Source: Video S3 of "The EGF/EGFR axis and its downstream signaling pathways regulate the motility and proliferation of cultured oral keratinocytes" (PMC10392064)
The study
The authors grow primary keratinocytes from human oral mucosa without serum or feeder cells, change growth supplements or add inhibitors of signalling proteins, and measure cell and colony motion from time-lapse images with optical-flow software. They measure population doubling time separately, by counting cells.

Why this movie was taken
It is the EGFR inhibitor condition. Cells were in basal medium containing 1 ng/mL EGF (epidermal growth factor) plus 40 nM PD168393, a specific inhibitor of the EGF receptor, EGFR. Comparison movies show basal medium without EGF, and with EGF but no inhibitor. There is one panel, in greyscale transmitted light (phase-contrast appearance), with no fluorescent marker. It was filmed with a 4x objective. Imaging began about 36 h or more after the inhibitor was added; images were taken every 15 min for 24 h. The frames carry no clock, label or scale bar.

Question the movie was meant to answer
How do oral keratinocytes and their colonies move over 24 h when EGF is present together with an EGFR inhibitor?

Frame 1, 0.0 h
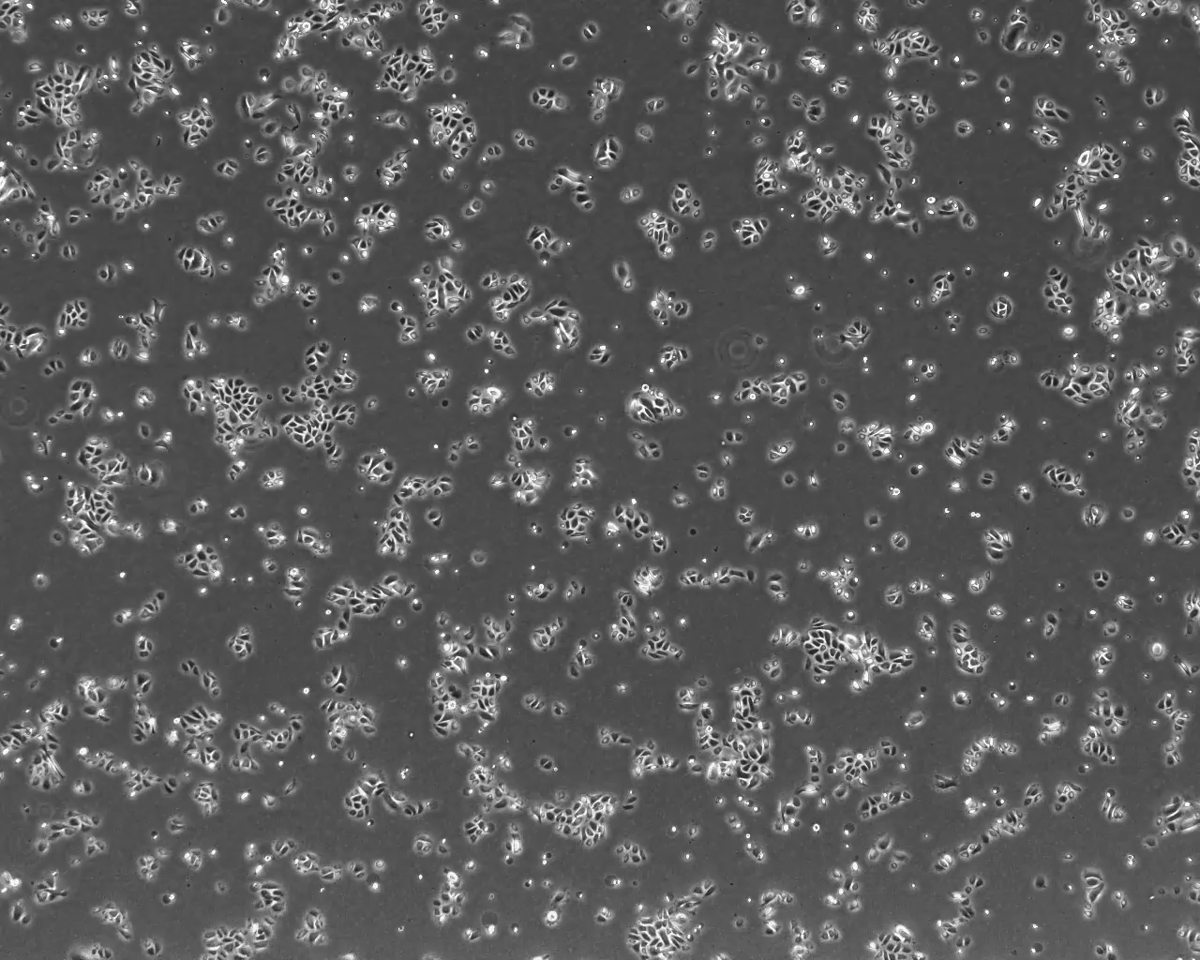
Oral keratinocytes form the proliferative, stratifying lining of the mouth. Here they grow directly on the dish without serum or feeder cells, so they depend heavily on added growth factors. In keratinocytes generally, EGF binds EGFR and turns on its kinase, and signalling through ERK, PI3K and other pathways promotes lamellipodial protrusion, adhesion turnover and migration, as well as division. PD168393 covalently blocks that kinase, so EGF is present but its receptor should signal poorly; the drug should also blunt any EGFR ligands the cells make themselves. The experiment therefore asks how much movement remains without EGFR activity.

After 36 h or more in the drug, the cells sit in many separate islands, from pairs and small groups to irregular colonies of several dozen, with single cells between them and much bare substrate. Within islands, small polygonal cells pack closely, with bright borders, suggesting that cohesion is intact; a few larger, flatter cells may be differentiating. Most colony edges are compact, with few broad lamellae resolvable at this magnification. Small, rounded, bright cells could be dividing, weakly attached or dying. Islands could have arisen by clonal growth, by aggregation or from clumped seeding, and one frame cannot reveal motility.

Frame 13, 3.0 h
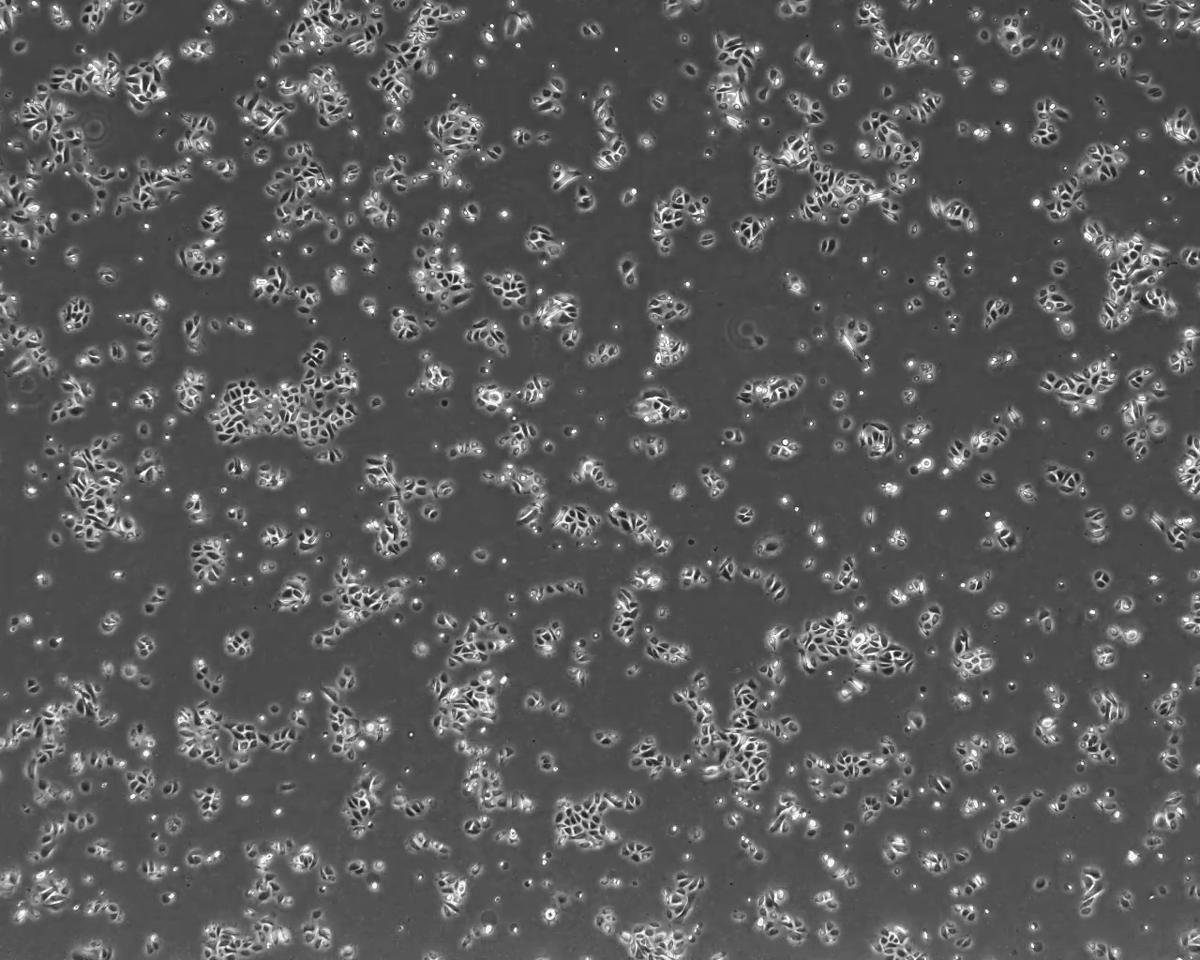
The keratinocytes are still motile with EGFR inhibited, but slowly: within 3 h, cells shuffle and colonies change outline, though most islands stay near where they began. The clearest event is a fusion. Two neighbouring colonies of a few dozen cells each, first separated by a narrow strip of bare substrate, make contact through a cell bridge at about 1 to 1.5 h, then close the remaining gap into one continuous sheet by 2.5 to 3 h. Several small groups also shift or change shape. This shows that aggregation contributes to island growth; division is too slow to fill such a gap alone.

A typical cell moves only about a tenth of a cell spacing per 15 min. That is roughly 40% of the movement over the same hours in the companion field with EGF alone, and close to the field without EGF, as expected if the drug removes most EGF-driven motion. These are single fields of differing density. The remaining crawling probably relies on integrin adhesion and Rac-driven actin protrusion maintained by matrix or other medium signals, although incomplete EGFR block is possible. Cadherin junctions would then hold the merged colony together.

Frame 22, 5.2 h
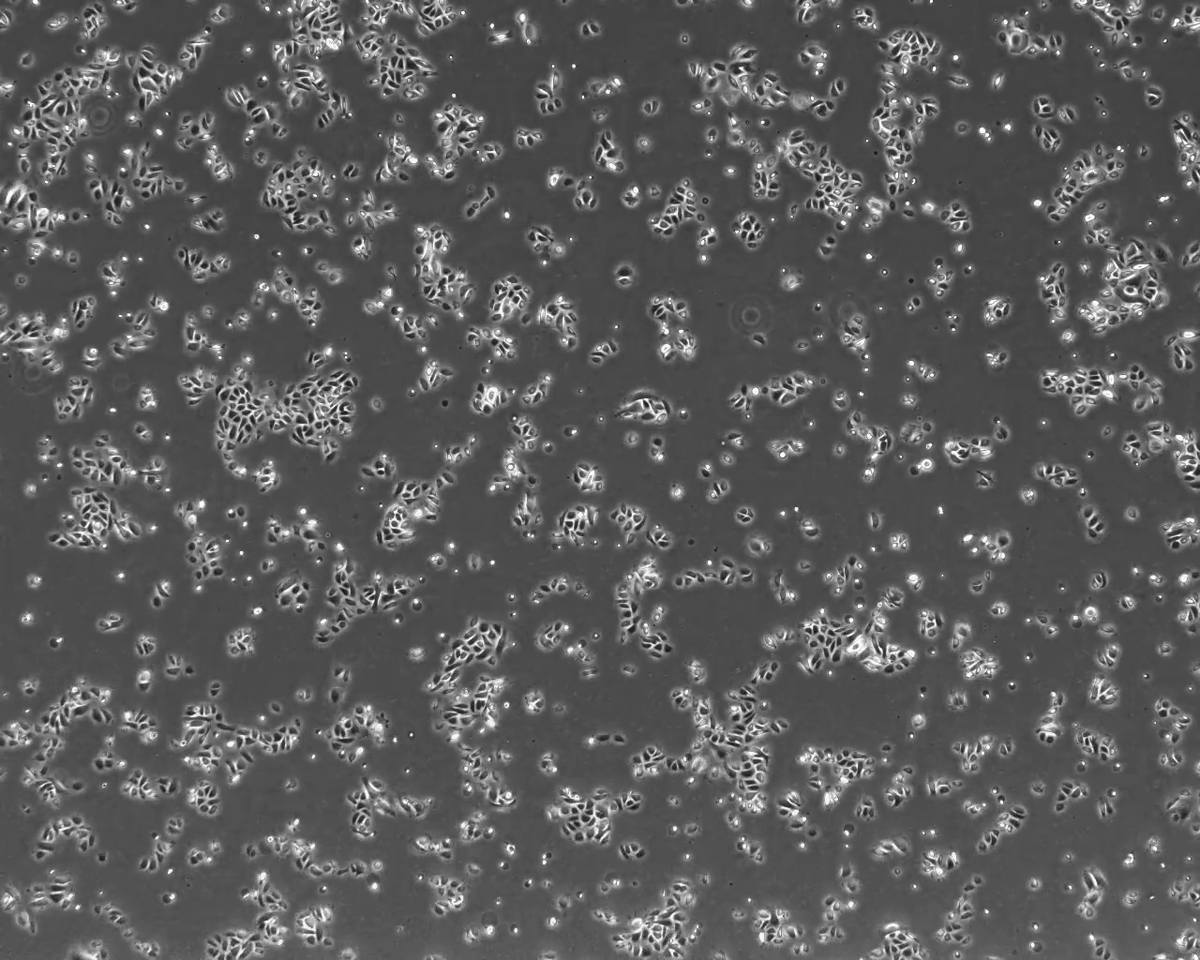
With EGFR inhibited, the keratinocyte colonies keep remodelling rather than simply enlarging. The newly fused colony stays in one piece but draws into a bow-tie with a narrowing waist by 5 h, so its two halves are held together without having rounded into one mass. A small neighbouring group touches its flank at about 3.5 h, yet by 4.5 h the contact has thinned or broken, while a short file of cells extends from the colony's lower edge toward another group. Nearby, a straggling, branched colony gathers into a compact island between 4 and 5 h, while an elongated one draws into two clusters with little or nothing connecting them.

Contacts thus form and loosen within hours. Probably, cadherin adhesion and actomyosin tension pull cells together while edge cells crawling on integrins pull them apart; the balance would decide whether a colony compacts, stretches or splits. Division could add cells, but cannot explain such rapid rearrangement.

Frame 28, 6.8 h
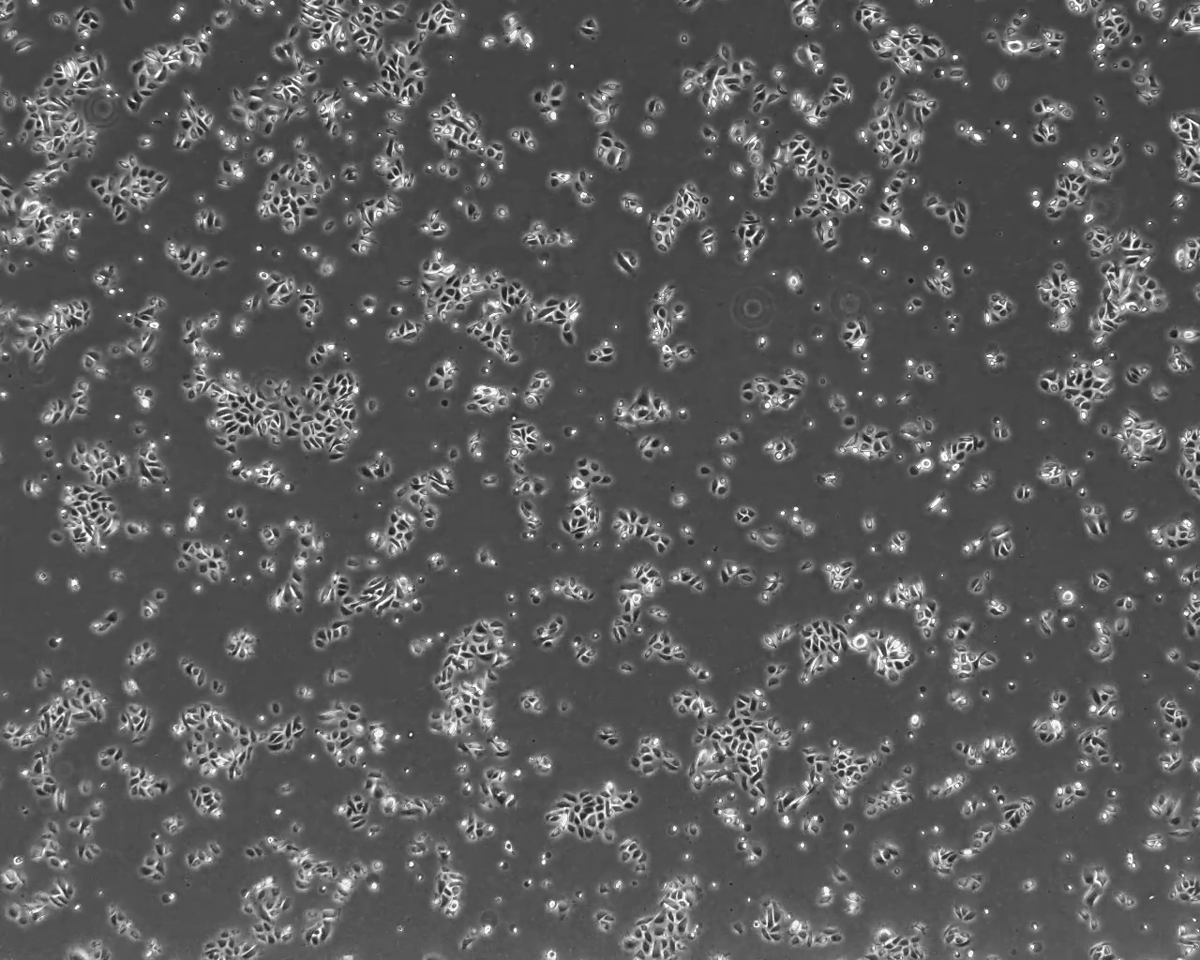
The keratinocytes keep exchanging neighbours with EGFR inhibited, and contacts between islands are now producing larger assemblies. The bow-tie colony does not split: its waist fills between about 5.2 and 6.2 h, leaving a broad band, so the earlier narrowing was temporary. A small group at its upper flank joins by about 6 h, and by 6.5 to 6.8 h further cells lengthen this junction into an arm. Meanwhile, the short file below the colony loses its connection by about 5.8 h and remains as a separate cluster.

To one side, several separate islands link into one irregular colony by 6.8 h, and scattered groups above gather into a compact island. Another colony instead stretches out and thins by 6.2 h.

Cells probably crawl or are pulled into the waist while cadherin junctions and actomyosin tension hold the sheet together. Filling this fast is hard to explain by division. Thinly attached cells seem easiest to lose, perhaps because fewer junctions resist their crawling.

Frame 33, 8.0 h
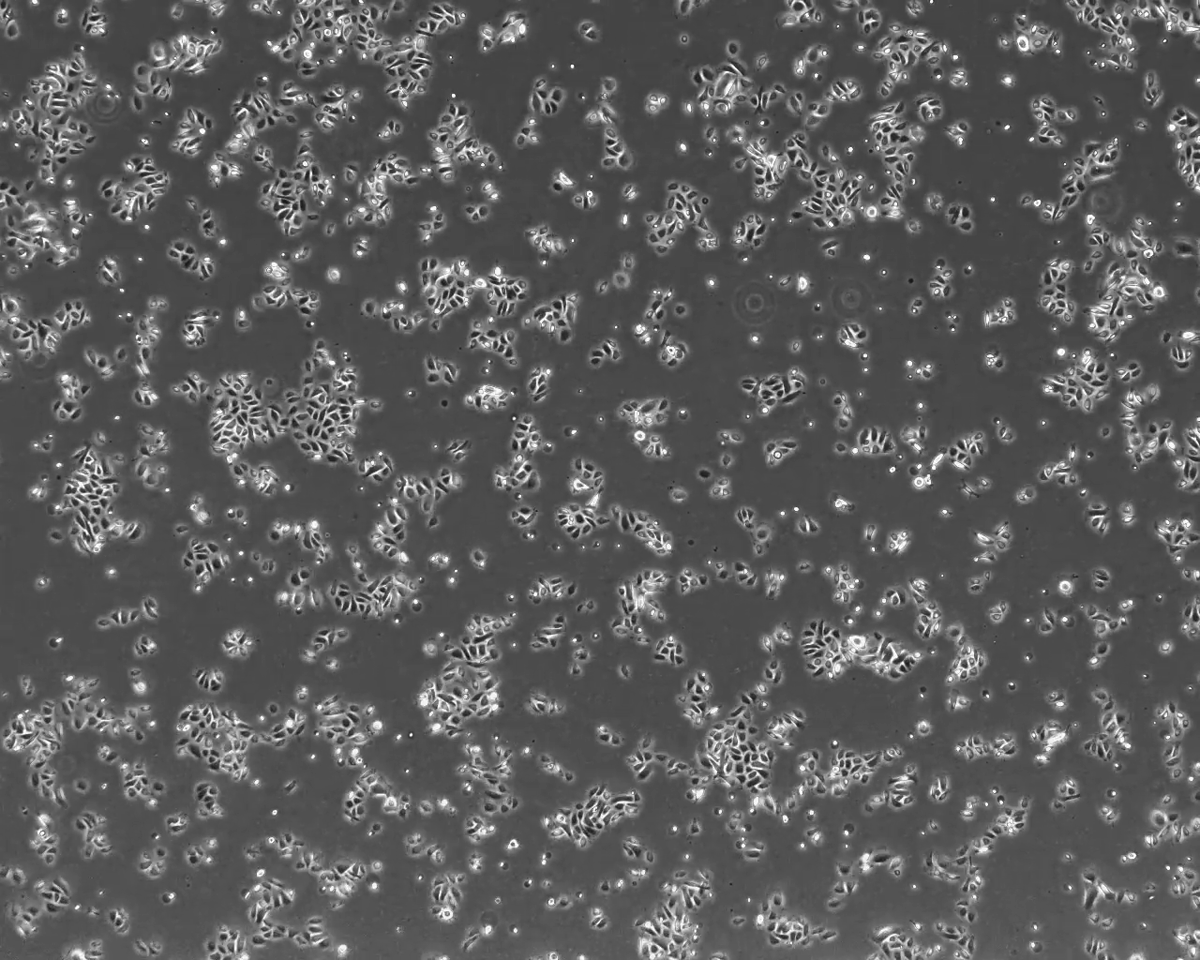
The keratinocytes continue to make and lose contacts under EGFR inhibition, and the large fused colony is under renewed strain. Its broad waist thins from about 7.2 h, and by 7.5 to 8 h only a narrow bridge joins two compact lobes. The filling described earlier was therefore itself temporary. The arm on its upper flank also separates by about 7 h, while a small group above the other lobe joins it by about 7.5 h and forms a new peak. Nearby, two adjacent islands merge by about 7.2 h into one elongated colony, whereas the irregular colony to the other side loosens by 8 h.

This turnover comes as cells speed up across the whole field: they now move about 1.7 times as far per 15 min as in the first 3 h. The cells may be escaping the drug, for instance by making new receptor, or responding to rising density; cultures of these cells without inhibitor also sped up slightly over 4 h at about 30% confluence (PMC8128884).

Each lobe probably contracts or crawls as a unit, with actomyosin tension transmitted through cadherin junctions and concentrated on the few cells in the waist. Cells leaving the waist for either lobe could look the same. Contact alone thus does not guarantee lasting fusion.

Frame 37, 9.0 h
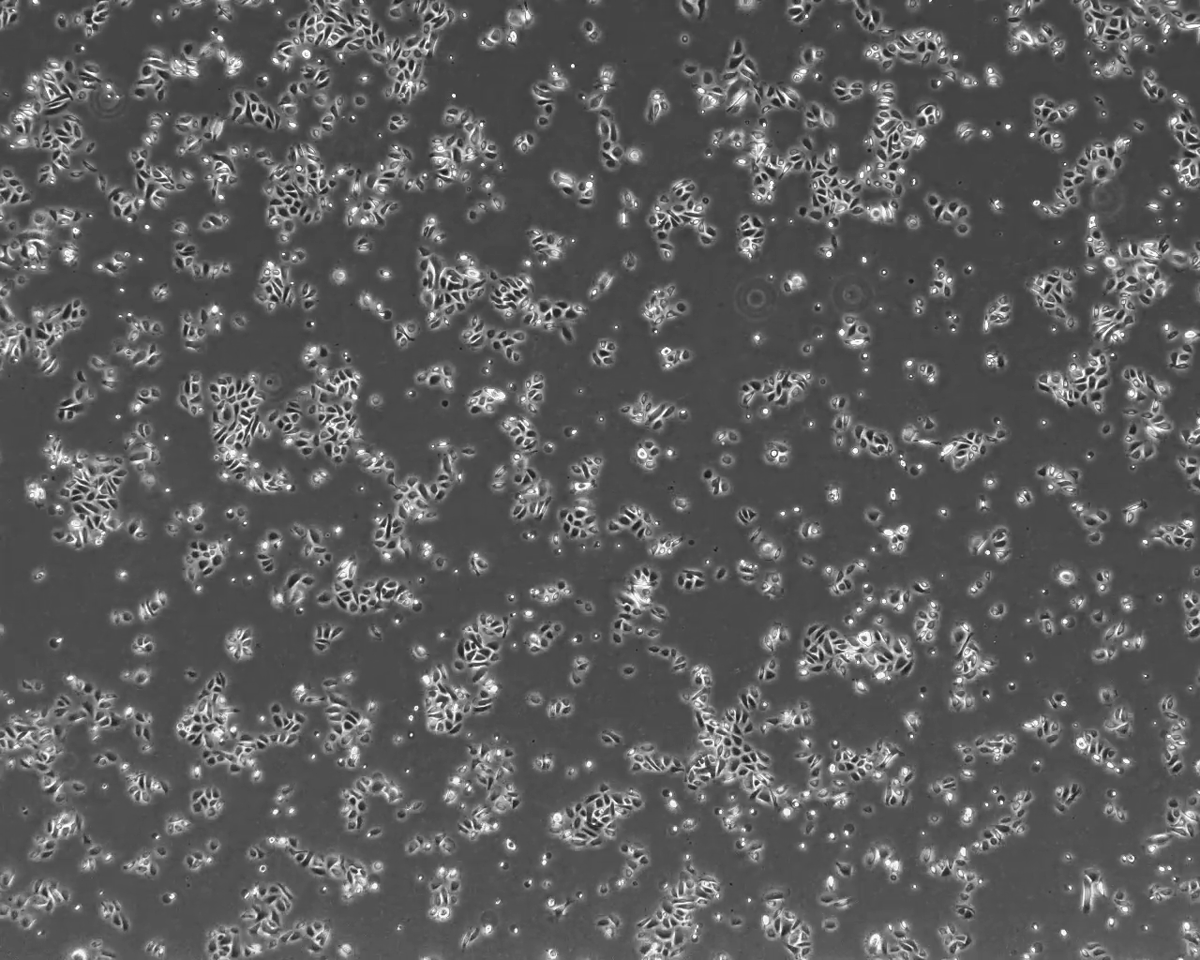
The keratinocytes are now loosening within colonies as well as between them, with EGFR still inhibited. The two-lobed colony's bridge thins until little or no contact is visible at 9 h, though fine processes could be missed at this magnification. Its more compact lobe draws out a tail that meets the small group below by about 8.8 h, while the other lobe opens gaps from 8.5 h. This weakens my earlier idea that each lobe contracts as a unit: cells within one lobe also pull apart.

Elsewhere, a compact island spreads into a branched strand, whereas three neighbouring groups link into one elongated colony, and a large colony farther away extends a file of cells toward another group.

Crawling on integrins probably strains cadherin junctions throughout the sheet, with neighbours letting go and re-adhering locally. Loss of junctional strength could contribute, but new contacts forming at the same time argue against general failure of adhesion.

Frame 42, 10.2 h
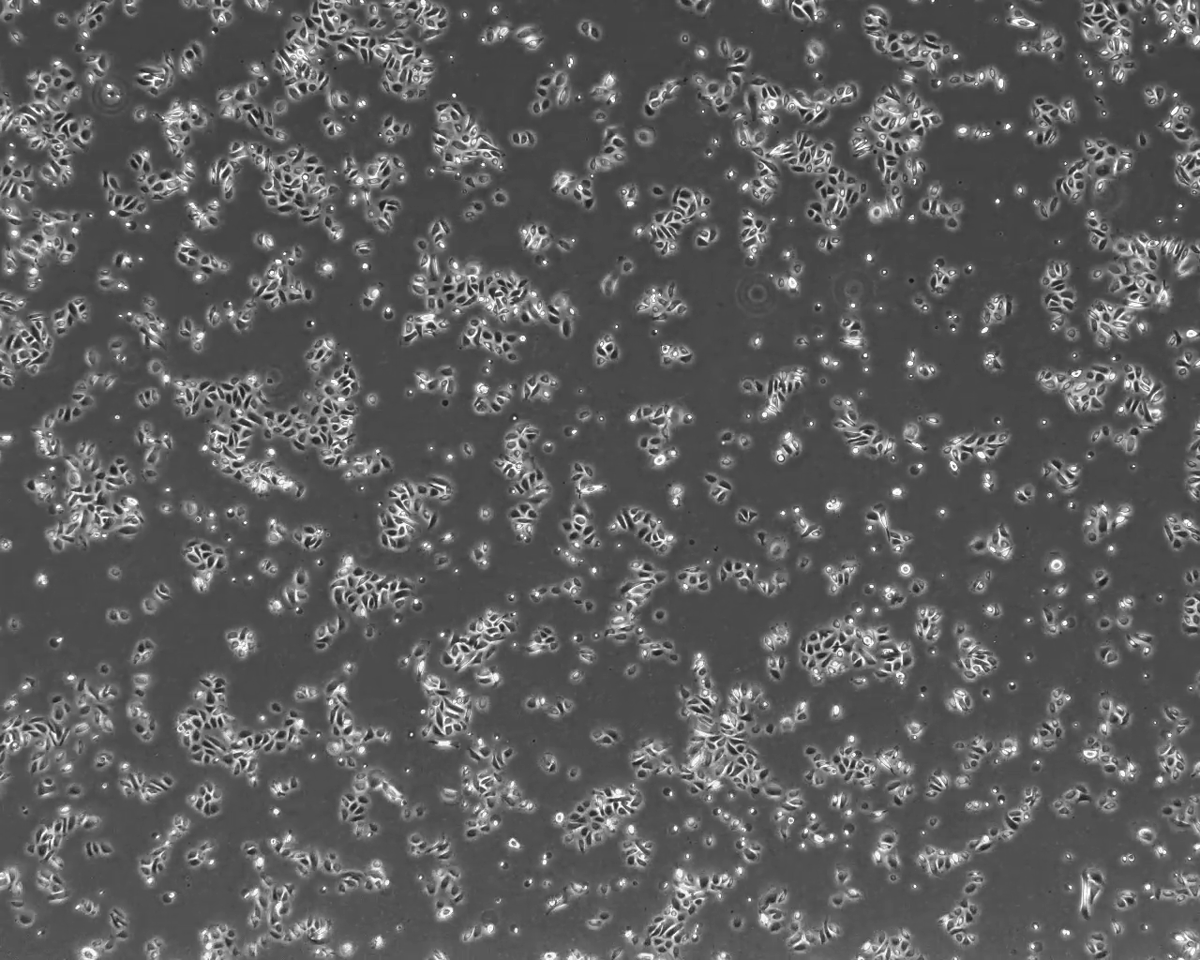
The two lobes that had come apart by 9 h rejoin, showing that cells remain able to re-form contacts with EGFR inhibited. Their facing edges meet again by about 9.2 to 9.5 h, and by 10 to 10.2 h a bridge several cells wide links them into a V-shaped colony. A small group beside the compact lobe also joins by about 9.5 h, and the tail below lengthens along the colony's lower edge.

Next to this colony, a straggling strand gathers into a compact island by about 9.5 h and stays compact, whereas a large island on the other side loosens and opens gaps. Farther away, the file of cells reaching from a large colony toward another group is drawn in or broken by 10.2 h.

Edge cells probably crawl into the narrow gap and rebuild cadherin junctions on contact, with actomyosin tension then thickening the bridge. Repeated separation and rejoining of the same lobes suggests local, reversible adhesion rather than steady dispersal or compaction.

